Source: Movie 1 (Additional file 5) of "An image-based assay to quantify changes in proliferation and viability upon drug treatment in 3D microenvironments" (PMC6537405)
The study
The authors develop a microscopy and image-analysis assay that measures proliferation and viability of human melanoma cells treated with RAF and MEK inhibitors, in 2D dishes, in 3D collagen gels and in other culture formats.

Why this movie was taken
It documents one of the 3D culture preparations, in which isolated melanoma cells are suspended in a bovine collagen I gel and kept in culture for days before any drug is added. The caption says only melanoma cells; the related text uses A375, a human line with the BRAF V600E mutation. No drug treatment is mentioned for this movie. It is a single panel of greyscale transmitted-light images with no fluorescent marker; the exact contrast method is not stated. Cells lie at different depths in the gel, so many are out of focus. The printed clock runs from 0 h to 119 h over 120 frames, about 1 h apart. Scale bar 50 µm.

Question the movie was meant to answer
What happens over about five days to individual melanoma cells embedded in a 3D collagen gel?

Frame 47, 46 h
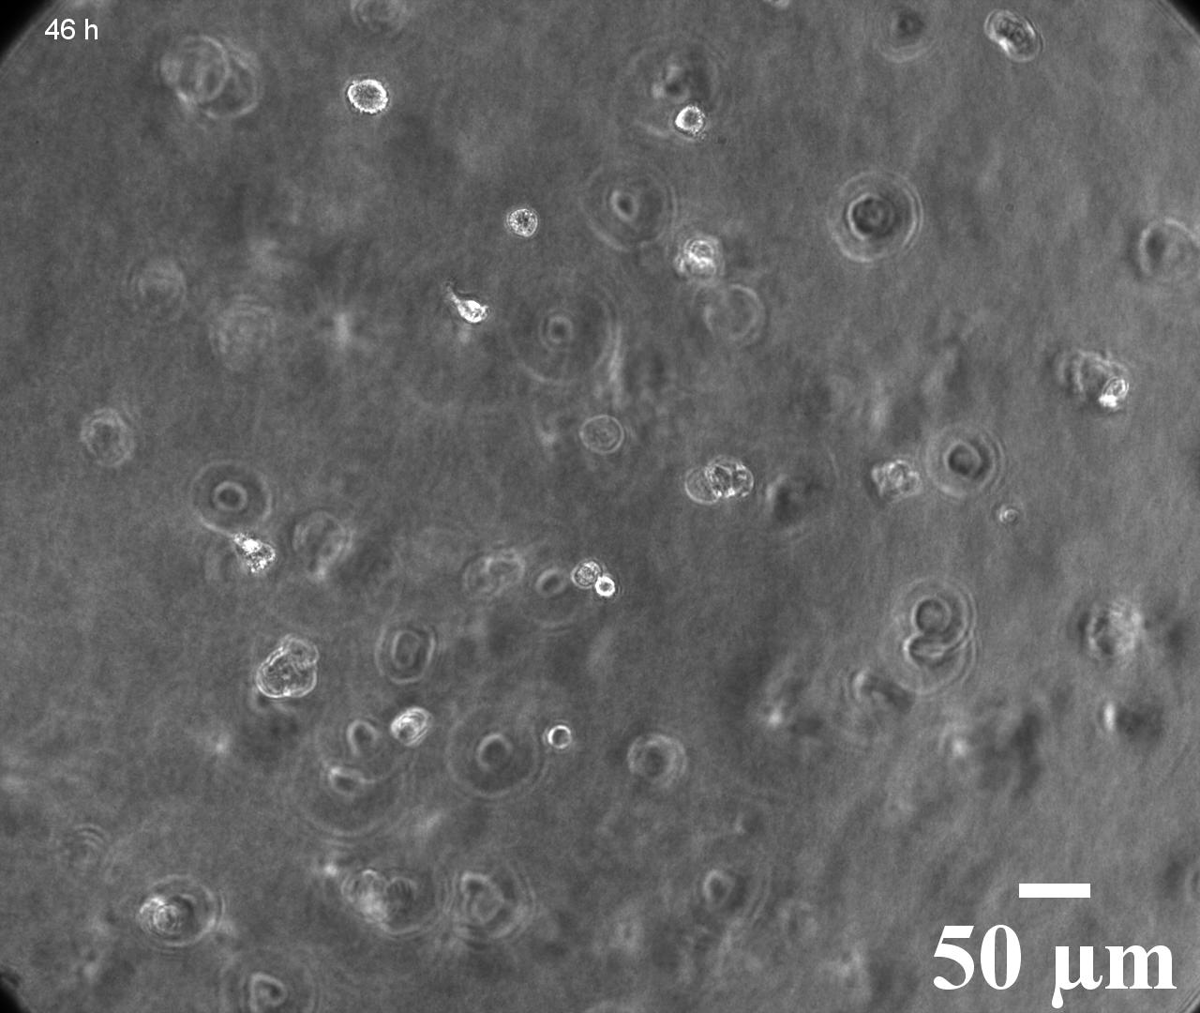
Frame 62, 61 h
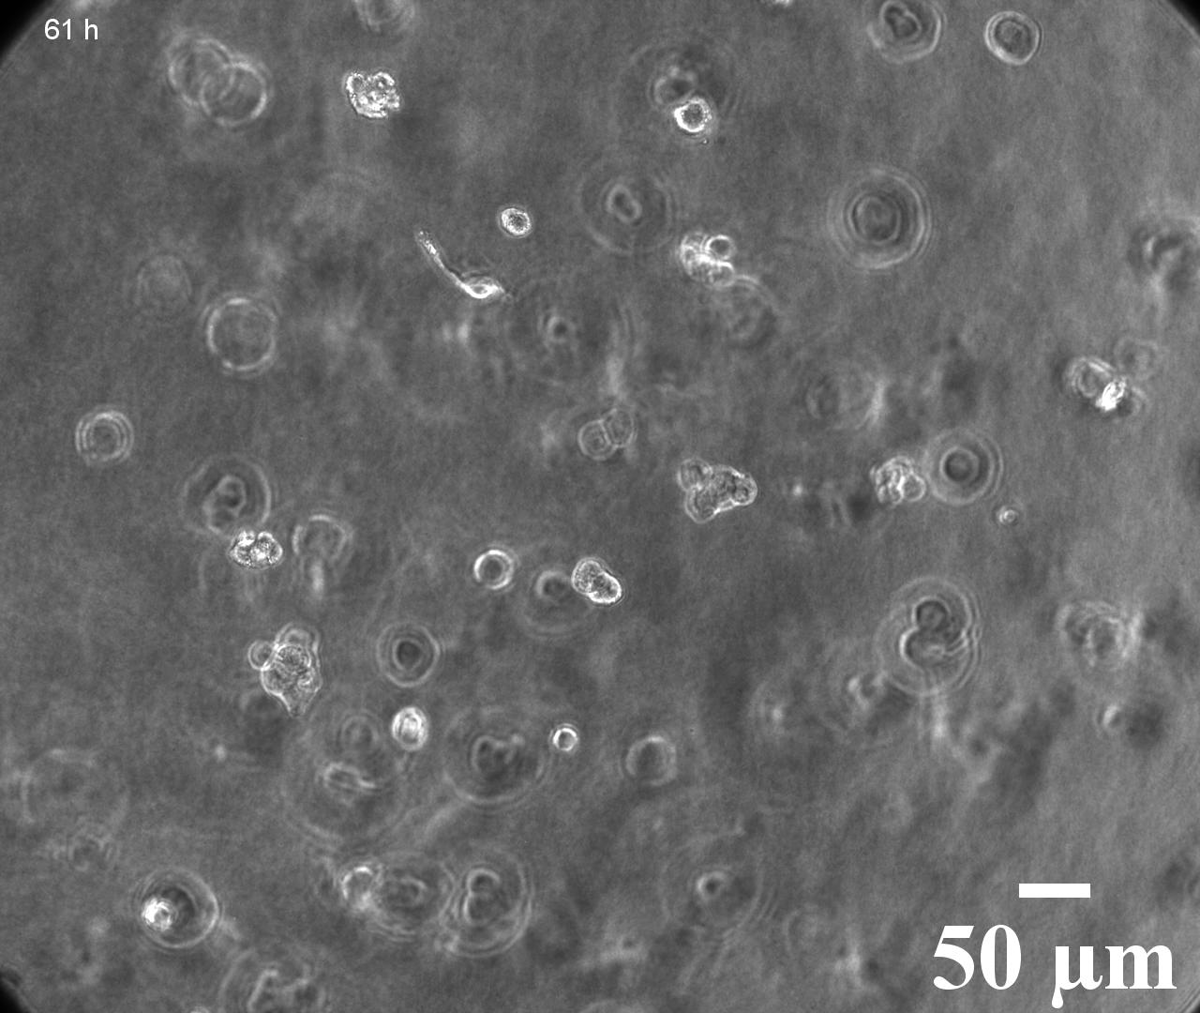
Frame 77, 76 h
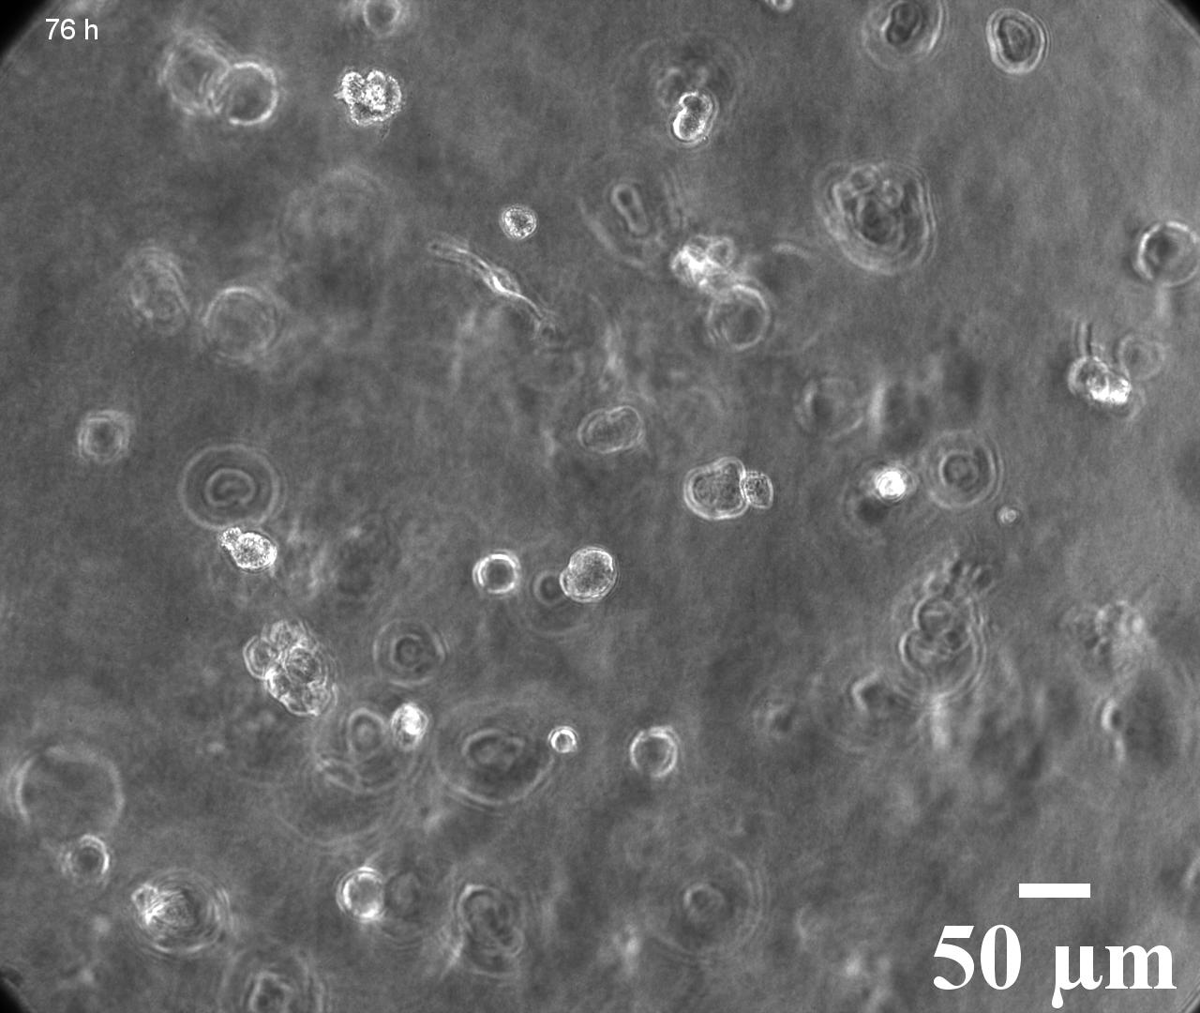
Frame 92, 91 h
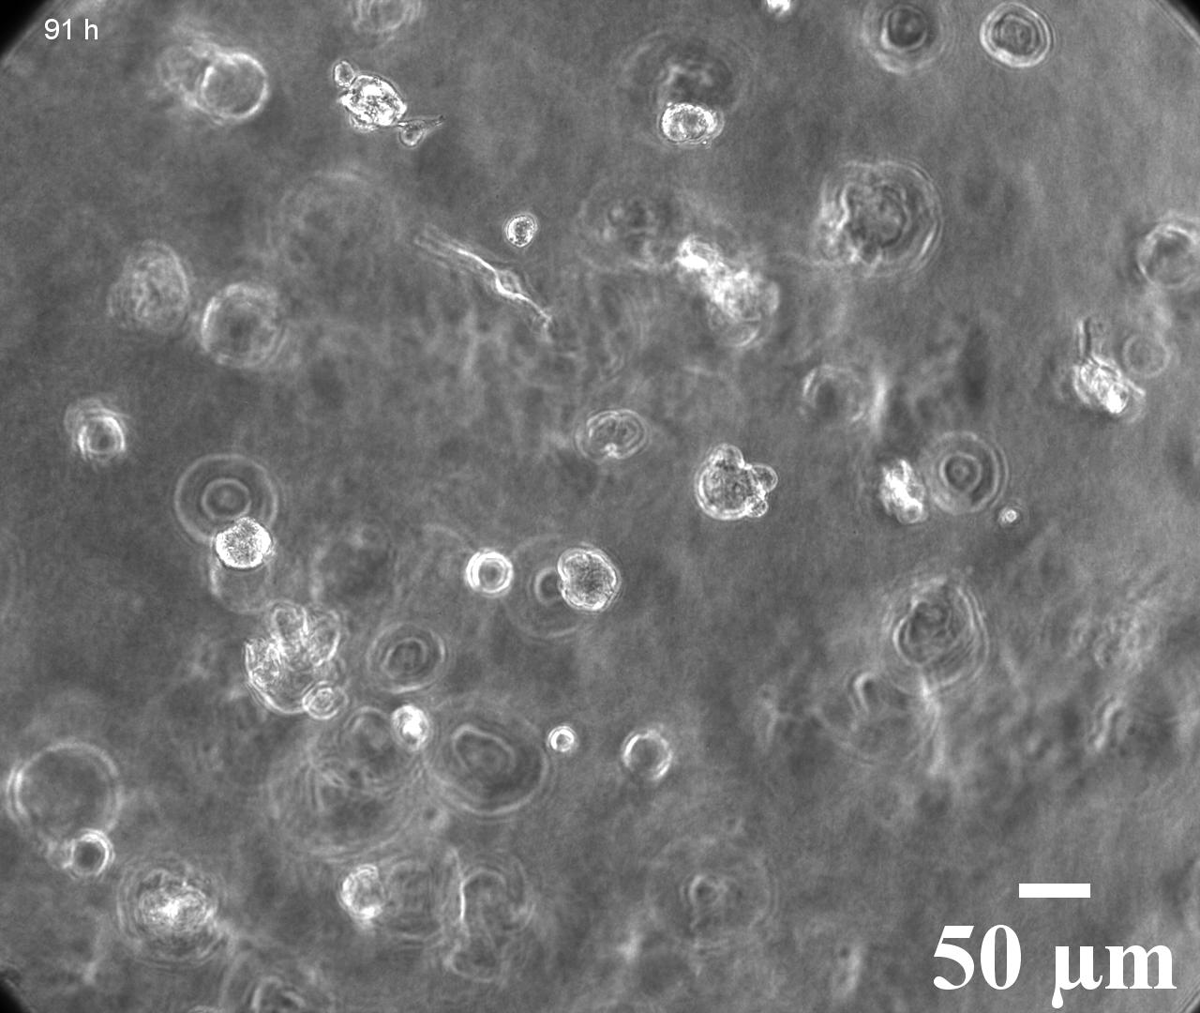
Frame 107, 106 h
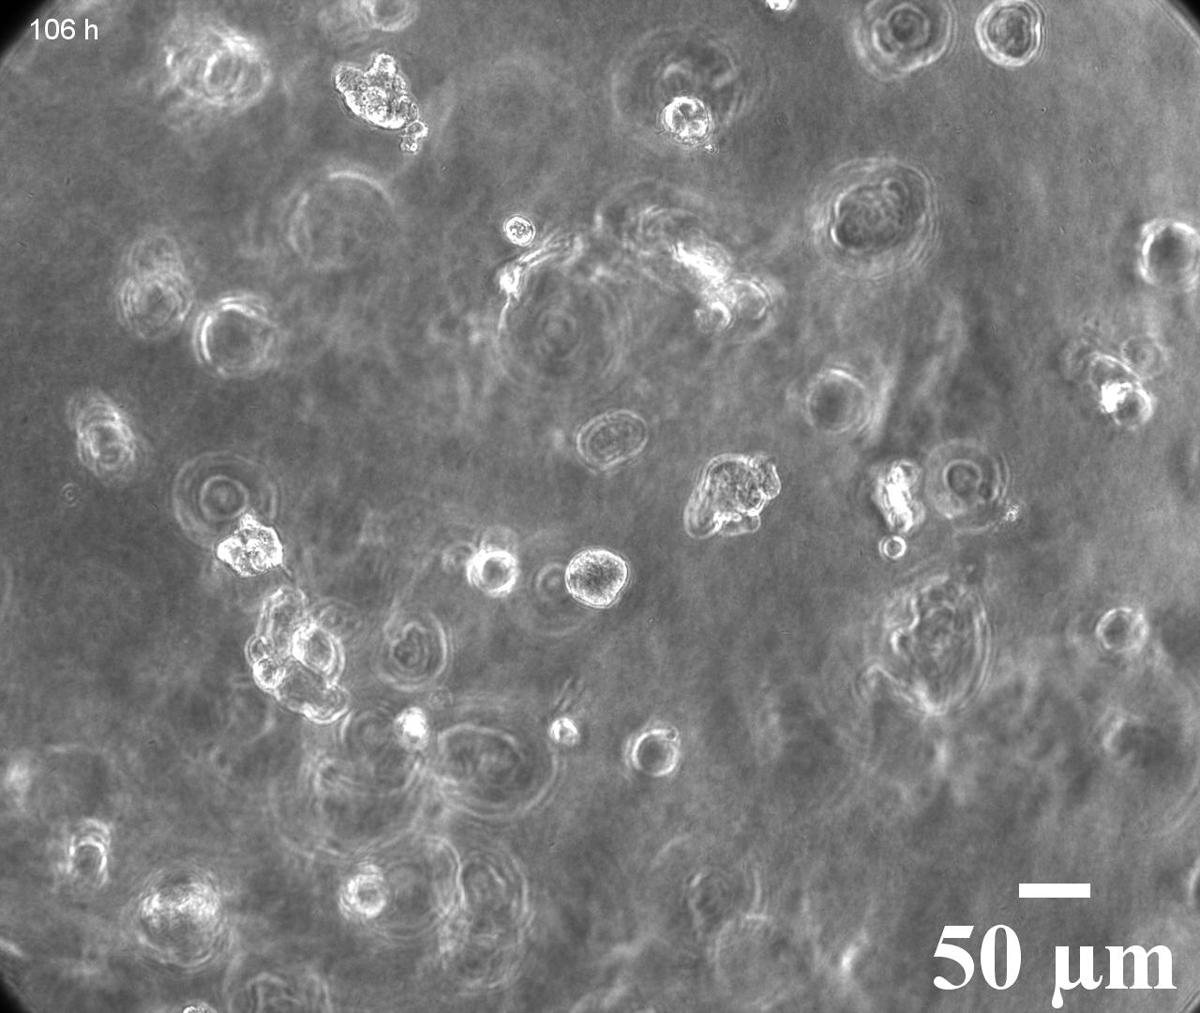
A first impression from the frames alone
Initially defocused round cells come into sharp focus one after another, while the in-focus colonies stay sharp. Seen: several bodies that start as soft rings at nearly fixed lateral positions sharpen into bright-rimmed cells at different times: the one near the middle at about 47-57 h, the far-left one at about 61-71 h, the lower-left one at about 71-75 h, and the one below the middle at about 91-95 h. The left colony and the granular cluster above it stay in focus, and many dark-centred ringed cells remain defocused, so a single focal-plane shift does not easily explain it. Inference: cells may move or settle along the depth axis, or the gel may thin through cell contraction and carry layers towards the plane. Growth into the plane is another option. The notes judged migration only in the lateral plane, so depth movement may be an overlooked part of the behaviour, and arrivals in focus could be mistaken for proliferation.

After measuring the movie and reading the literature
Blurred cells brighten without coming into focus
Four round melanoma bodies that seem to drift into focus in a collagen gel never do: their blur rings brighten at different times but shrink by 10% or less and show no cell detail, so a change in how each body bends light is a better guess than movement in depth.

The question is whether melanoma cells in a collagen gel move along the depth axis, because several faint rings seem to become crisp cells one after another. Depth itself cannot be tested here: there is no z-stack, no bead, no stated optics and no second movie.

The staggered brightening is real in 4 of 4 named bodies. It is not a steady arrival: rings brighten, become lobed or doubled, fade and brighten again.

None of the four comes into focus. A cell approaching the plane should have a shrinking blur ring and end with a granular interior. In two bodies the radius is unchanged within about 2%; in the other two it falls by 5-6% at the bright phases, or 6-10% late against early. Rings stay well above the 10-11 px of two sharp round cells, edges stay 5.5-6.5 px wide, and interiors gain no texture. A focused cell stayed sharp throughout, so the focal plane did not drift.

Why do they brighten? The four rings share one uneven pattern in the same orientation (mean r 0.73, null limit 0.29), and three bodies on the other side of focus match it when turned by about 180 degrees. This suggests that each body projects the microscope's illumination aperture like a small lens. Under assumed phase-contrast optics, ring radius then follows depth and brightness follows cell size. The measured shrinkage would raise contrast by less than 1.2-fold, against 1.8- to 2.4-fold at the bright phases. A stronger lens at nearly fixed depth is therefore the better reading, about 75%; growth, rounding or division as its cause is inferred, not seen.

Several results count against a simple version. In the two shrinking bodies, a slight approach could explain most of the late-versus-early rise. Two larger rings widened, which the ruler would read as moving away. Some pattern pairs match poorly, and bright-field simulation is much less sensitive to size. One small near-focus body shrank while moving sideways and may really have shifted in depth. Gel thinning is unlikely because three of three opposite-side rings widened; in the one tested, core and ring grew together at nearly constant spacing.

The paper uses the movie to show spheroids growing from single cells and does not treat these bodies. Defocus rings as depth rulers are established in collagen gels (PMC3137636) and for bacteria (PMC4659942). What remains is a caution: a brightening ring in a thick gel is not a cell arriving in focus.

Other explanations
A. Cells migrating or settling towards the plane, as the main cause: 12%. For: staggered; 2 of 4 shrink 5-10%; late/early contrast in those 2 is compatible. Against: 0 of 4 reach focus; the other 2 brighten 1.8-2.2x without shrinking.
B. Gel thinning carrying layers in: 4%. For: paper notes collagen contraction above 20,000 cells with its HFF1 fibroblasts. Against: rings on the opposite side widen in 3 of 3. Only K1 was tested for spacing: outer minus core 23, 23, 24, 26.5, 24 px over 1-99 h while its core grew 7 to 20 px, so growth fits at least that one.
C. Global focus drift: 2%. Against: sharp cell remains sharp; unsynchronised changes.
D. Enlargement exactly offsetting an approach: 7%. Not excluded by image data alone; only the simulation speaks against it.
Rising haze (mean grey 101 to 134) alters late contrast but not body-by-body timing.

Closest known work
Nearest, opened at passages: PMC3137636. Unlabelled cancer cells in collagen gel, 10x phase contrast with z-stacks; cells are bright disks in focus with growing off-focus rings, a pair of cones in z. Same: ring size encodes depth. Differs: z-stacks were taken; the passages read do not discuss rings brightening at constant radius. PMC4659942 (opened at passages): bacteria located in z from phase-contrast diffraction patterns and a bead library. Same: pattern as depth ruler. Differs: small objects that do not grow. PMC11520405 (abstract only): out-of-focus label-free cells, attributed to migrating immune cells. Left as new: no biology; only the caution that ring brightness and ring radius must be read separately.

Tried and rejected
First tracker hopped between lobes and fitted a nearby body; replaced by a fixed-position fit, then a subpixel one. First simulation had too few illumination angles and irregular rings; rerun, whose other-side peaks remain irregular at some depths, so no number from that side is used. In-focus radius fits failed on granular cells (5-8 px). Early far-left has only 3 usable frames in a check. Gel thinning, focus drift and gain changes were tested and do not explain the timing. An earlier form of this report gave fixed depth 85%; the approach-only prediction and the late/early comparison lowered it.

